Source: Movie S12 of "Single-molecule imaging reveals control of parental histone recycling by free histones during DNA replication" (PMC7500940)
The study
The authors stretch single lambda DNA molecules carrying sparse fluorescent nucleosomes, tether both ends to the glass of a flow cell, replicate them in nucleus-free Xenopus laevis egg extracts, and follow parental histones and replication forks by TIRF microscopy.

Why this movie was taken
It is one of a set of single-molecule examples of replication forks meeting nucleosomes, apparently in regular (not histone-depleted) extract. There are no cells in view. Yellow is recombinant histone H4 labelled with Alexa Fluor 647 (H4-E63C) in the nucleosomes placed on the DNA beforehand; red is Fen1-KikGR, a fluorescent protein that decorates replication bubbles, so it marks newly replicated DNA. The DNA itself is not stained, and unlabelled histones from the extract are invisible. Covers 10-46 min of the replication reaction, about 1 min between frames; 1 s of movie is 10.3 min. Scale bar 2 µm. Resolution along the DNA is about 1 kbp.

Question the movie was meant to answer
What happens to the labelled histone signal, and to the growing replication bubble, when a fork reaches a nucleosome?

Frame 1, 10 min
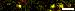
A single lambda DNA, tethered at both ends, carries a few pre-assembled nucleosomes in extract that supplies the replication machinery. In such extracts, loaded MCM2-7 helicases are activated as CMG, and two forks run outward from each origin while polymerases copy both strands. Fen1, which normally processes Okazaki fragment flaps, decorates the new duplex, so Fen1-KikGR should appear as a tract that lengthens as forks advance. A nucleosome in the way has to be disrupted. From other work, its H3-H4 can be handed to a daughter strand by fork-associated chaperones, including MCM2 itself, or lost to the soluble histone pool. The histones might also be pushed ahead, or the fork might stall. Labelled H4 can distinguish these fates by staying, moving or disappearing, although loss could also be bleaching.

At 10 min the template still looks largely unreplicated: H4 marks one isolated nucleosome site and, about 5 µm along the presumed DNA axis, two more roughly 1.4 µm apart. Each spot could hold more than one nucleosome, given the ~1 kbp resolution. Fen1-KikGR shows no clear tract between them; the weak patch beside the isolated site lies off the axis and is probably background, though a very small bubble could be hidden.

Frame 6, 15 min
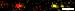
Replication has now started beside the isolated nucleosome, and the new bubble has reached its site. Fen1-KikGR first forms a compact patch there at 14 min, on the side facing away from the other two nucleosomes, with H4 still bright at its edge; a broad Fen1 haze on that side at 11 min had gone by 12 min and was not a tract. By 15 min, Fen1 is stronger and extends to the H4 site, where H4 is down to about half. An origin probably fired nearby a little earlier, staying invisible until enough Fen1 had gathered on the nascent DNA.

The timing would fit a fork beginning to disrupt the nucleosome. However, H4 also dimmed at 13 min, before any compact Fen1, and was bright again at 14 min, so one dim frame cannot establish eviction; dye blinking is also possible. Between 10 and 14 min, H4 shifted about 0.4 µm inward, mostly before the tract touched it, and its larger distant neighbour moved about 0.2 µm the same way, suggesting DNA movement rather than histone pushing. Both distant sites, still unreplicated, keep their H4.

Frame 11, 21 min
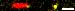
H4 keeps to the inward tip of the growing bubble, neither lost nor left behind on daughter DNA, so the inward-running fork appears to carry it along. From 15 to 21 min the Fen1-KikGR tract lengthens from about 1.1 to 2.7 µm as both ends advance, the inward one by about 1.1 µm and the outer by about 0.6 µm. An H4 focus, clear again from 16 min, stays within resolution of the inward tip and advances about 0.7 µm, so the dim signal at 15 min was not complete eviction.

The large distant H4 site moves only about 0.2 µm, so rigid drift of the whole molecule cannot explain this. Uneven DNA movement might: in a companion molecule from this study, an unreplicated H4 spot moved outward about 1 µm beside a growing bubble, much of it before visible contact. Here the histones could be slid ahead or held by the replisome, perhaps through MCM2, which binds H3-H4 (PMC4330383). A fork stalled against the nucleosome while unreplicated DNA shortens is less likely but not excluded.

The smaller distant H4 spot weakens from 17 min and is gone by 20 min, microns ahead of the fork. At 18 min signal bridges it to its larger neighbour, so merging is possible as well as bleaching or replication-independent loss.

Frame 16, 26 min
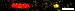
The inward fork carries H4 a little farther and then loses it from its tip. From 21 to 24 min the H4 focus keeps to the leading edge of the Fen1-KikGR tract and advances about 0.7 µm toward the distant site, which barely moves, so the histones still travel with the fork. H4 is not fading as it goes: it is brighter at 22-24 min than at 16-21 min. At 25 min the tip has no clear H4. That frame alone is weak evidence, since the distant H4 also dims, but at 26 min the distant site has recovered and the tip remains empty.

This abrupt loss, from an undiminished focus, is most simply release into the extract, although simultaneous bleaching of a few dyes is possible. At 24 min a weaker second H4 focus appears inside the tract, about 0.7 µm behind the tip, as if some histones had been left on daughter DNA. It is gone at 25 min, so lasting transfer is not shown.

As H4 disappears, the tract stops growing: it is about 3.5 µm at 24 min, 3.4 at 25 min and 3.1 at 26 min. Forks do not normally undo synthesis, so this small shortening probably reflects DNA motion or patchy Fen1 at the tip. Fork advance is not demonstrated after 24 min.

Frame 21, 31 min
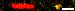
The first bubble's inward fork makes little net progress after losing H4, so it has probably slowed or paused. The Fen1-KikGR tract goes from about 3.1 back to 3.5 µm by 27 min, then stays near 3.4-3.7 µm until 30 min, about its 24 min length. From 24 to 30 min the inward tip averages roughly 0.03 µm/min, against about 0.15 µm/min while H4 was at the tip. Only at 31 min does the tract reach 3.8 µm, possibly the start of renewed advance. DNA recoil or changing Fen1 coverage could mimic part of this pause.

At 31 min Fen1-KikGR also appears over the distant H4 site for the first time. The inward fork is still about 3.7 µm away with no Fen1 tract between, so it cannot have delivered this signal. A second origin there is possible, but one weak frame fits transient Fen1 binding equally well. H4 persists at that site. It has shifted outward about 0.2-0.3 µm, so the unreplicated DNA is moving.

No stable H4 focus returns to the inward tip. Faint hints at 27 and 29 min do not persist, consistent with lasting loss from the fork by release, bleaching or transfer below detection.

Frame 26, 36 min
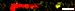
The first bubble's inward fork is now making net progress, without H4 at its tip. Between 31 and 36 min the Fen1-KikGR tract grows from about 3.8 to 4.6 µm along the axis, well beyond its 24 min length. Its inward tip advances about 0.6 µm, a pace of roughly 0.12 µm/min that is close to what it showed while carrying H4, so the fork seems to have recovered from its slow phase. The distant H4 site ends almost where it began, so whole-molecule drift does not explain the gain, though some recoiled DNA may still be straightening. Scattered hints of signal at the tip do not persist as an H4 focus.

Fen1 is gone from the distant H4 site by 32 min and does not return, so its appearance at 31 min was probably transient binding rather than an origin, as was a one-frame Fen1 spot beyond that site at 33 min. H4 there flickers but survives, still about 3 µm ahead of the fork.

The bubble's outer end hooks sideways briefly at 32 min and strongly at 36 min, probably slack replicated DNA swinging, or a nearby Fen1-coated strand.

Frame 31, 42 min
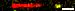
The inward fork still advances, but more slowly. From 36 to 40 min the inward tip of the Fen1-KikGR tract moves about 0.5 µm toward the distant H4 site, then it holds or slips back by 0.1-0.2 µm at 41-42 min, giving a net gain near 0.4 µm. The tract's total length hides much of this, rising only from 4.6 to about 4.8 µm, because the outer end draws in by about 0.2 µm as its sideways hook disappears. The distant H4 site is still about 2.7 µm ahead, so that nucleosome cannot be what slows the fork. The replisome may have slowed, or new synthesis may be masked by changing Fen1 coverage: Fen1 thins over the last micron at 41-42 min, while a faint extension beyond it at 42 min is too weak to count as progress.

The distant H4 dims at 41 min and recovers, which again shows that one dim frame does not mean eviction. No lasting H4 focus returns to the fork tip.

The hook at the outer end is gone by 38 min without lasting change to the axial tract, favouring a moving slack or neighbouring strand over new axial replication.

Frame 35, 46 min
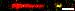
The bubble ends the movie slightly longer, but whether its inward fork is still moving cannot be settled. The Fen1-KikGR tract rises from about 4.8 µm at 42 min to 5.2-5.4 µm at 43-44 min, then measures about 5.1 µm at 45-46 min. The inward tip is about 0.3 µm farther along than at 42 min, similar to its frame-to-frame wavering, and the outer end makes no clear advance. Fen1 filling in thinly coated nascent DNA at the tip could produce much of the 43 min gain, as could slow synthesis.

No H4 focus returns to the tip, so the first nucleosome's histones appear to have travelled with the fork and then been lost from it, most simply by release, with bleaching or transfer below detection not excluded.

The distant H4 site, still about 2.5 µm ahead, dims by roughly a quarter at 44-46 min but persists, having shifted by no more than 0.2 µm. With the fork not yet there, bleaching or fork-independent loss could explain the dimming. The movie ends without showing a second encounter.

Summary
Forks run outward from an origin as CMG helicase unwinds DNA and polymerases copy it; nucleosomes in their path must be disrupted, and the old H3-H4 transferred, carried along or lost. At 10 min, H4 marked an isolated nucleosome site and two distant ones, without a clear bubble. Replication became visible beside the isolated site at 14 min and reached it by 15 min. From 16 to 24 min, H4 stayed at the inward tip of the lengthening Fen1-KikGR tract, undimmed, then disappeared from it at 25-26 min. The inward tip, which had advanced about 0.15 µm/min, made almost no progress from 24 to 30 min, then resumed at about 0.14 µm/min until 40 min before slowing again. The tract ended at about 5.1 µm, after 5.4 µm at 44 min. The smaller distant H4 spot was lost by 20 min without fork contact. The larger persisted, never reached by the fork, but shifted nearly 0.9 µm outward over the movie while the bubble's outer end stayed still after 24 min. Part of the apparent fork and histone travel may therefore be DNA movement.

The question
The movie answers this partly. The best reading is that H4 slid or was carried with the fork and was then evicted, which is also how the authors' legend classes it. The bubble kept growing after meeting the first nucleosome, and its inward tip later moved well past the point where H4 was lost, so that nucleosome was not a lasting block. From 16 to 24 min H4 moved about 1.4 µm and stayed at the tip, whereas the distant site shifted about 0.4 µm. Displacement alone is weaker evidence than it looks: in the companion eviction movie (S8), H4 also moved outward about 1 µm beside a growing bubble, much of it before visible contact. Persistence at the tip of an advancing bubble is the stronger sign. A fork stalled against H4 while unreplicated DNA shortened is less likely, but not excluded by Fen1 and H4 alone. Sliding ahead and replisome-bound carriage cannot be separated at ~1 kbp resolution.

The loss was abrupt, and the distant site kept most of its signal past 30 min, so release is favoured over gradual bleaching, though bleaching of a few dyes or transfer below detection remains possible. In these extracts eviction is the commonest fate of labelled H3 or H4, and depleting free H3-H4 makes transfer dominant (PMC8056035). This is one encounter; the distant nucleosome was not reached.

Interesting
1. The bubble grows asymmetrically. The outer end advances about 0.8 µm by 24 min and then stops, while the inward tip gains about 2.4 µm after 21 min. The outer fork may have reached the tether or stalled, or its new DNA may be slack. The asymmetry is fairly clear, its cause uncertain. Staining DNA afterwards and pulse-labelling nucleotides would show where template and synthesis end.

2. The fork slows for about 6 min just as it loses H4. Eviction may accompany a transient stall, or DNA recoil may mimic one. The slowing is moderately certain, the link speculative. Labelled CMG, which moves at about 400 nt/min in this system (PMC8056035), would show whether the helicase itself pauses.

3. The smaller distant H4 spot disappears without a fork. Bleaching is likely; removal by extract chaperones or remodellers, or merging with its neighbour, is possible. Low confidence. Vary the laser exposure, block origin licensing with geminin, and count bleaching steps.

4. Unreplicated histones drift outward as the bubble grows. Replicated DNA may be slacker than template compacted by unlabelled nucleosomes, so tension pulls the arms toward their tethers. The motion is clear, its cause and any effect on histone retention speculative. Test with fixed fiducial marks on the template and varied DNA extension.

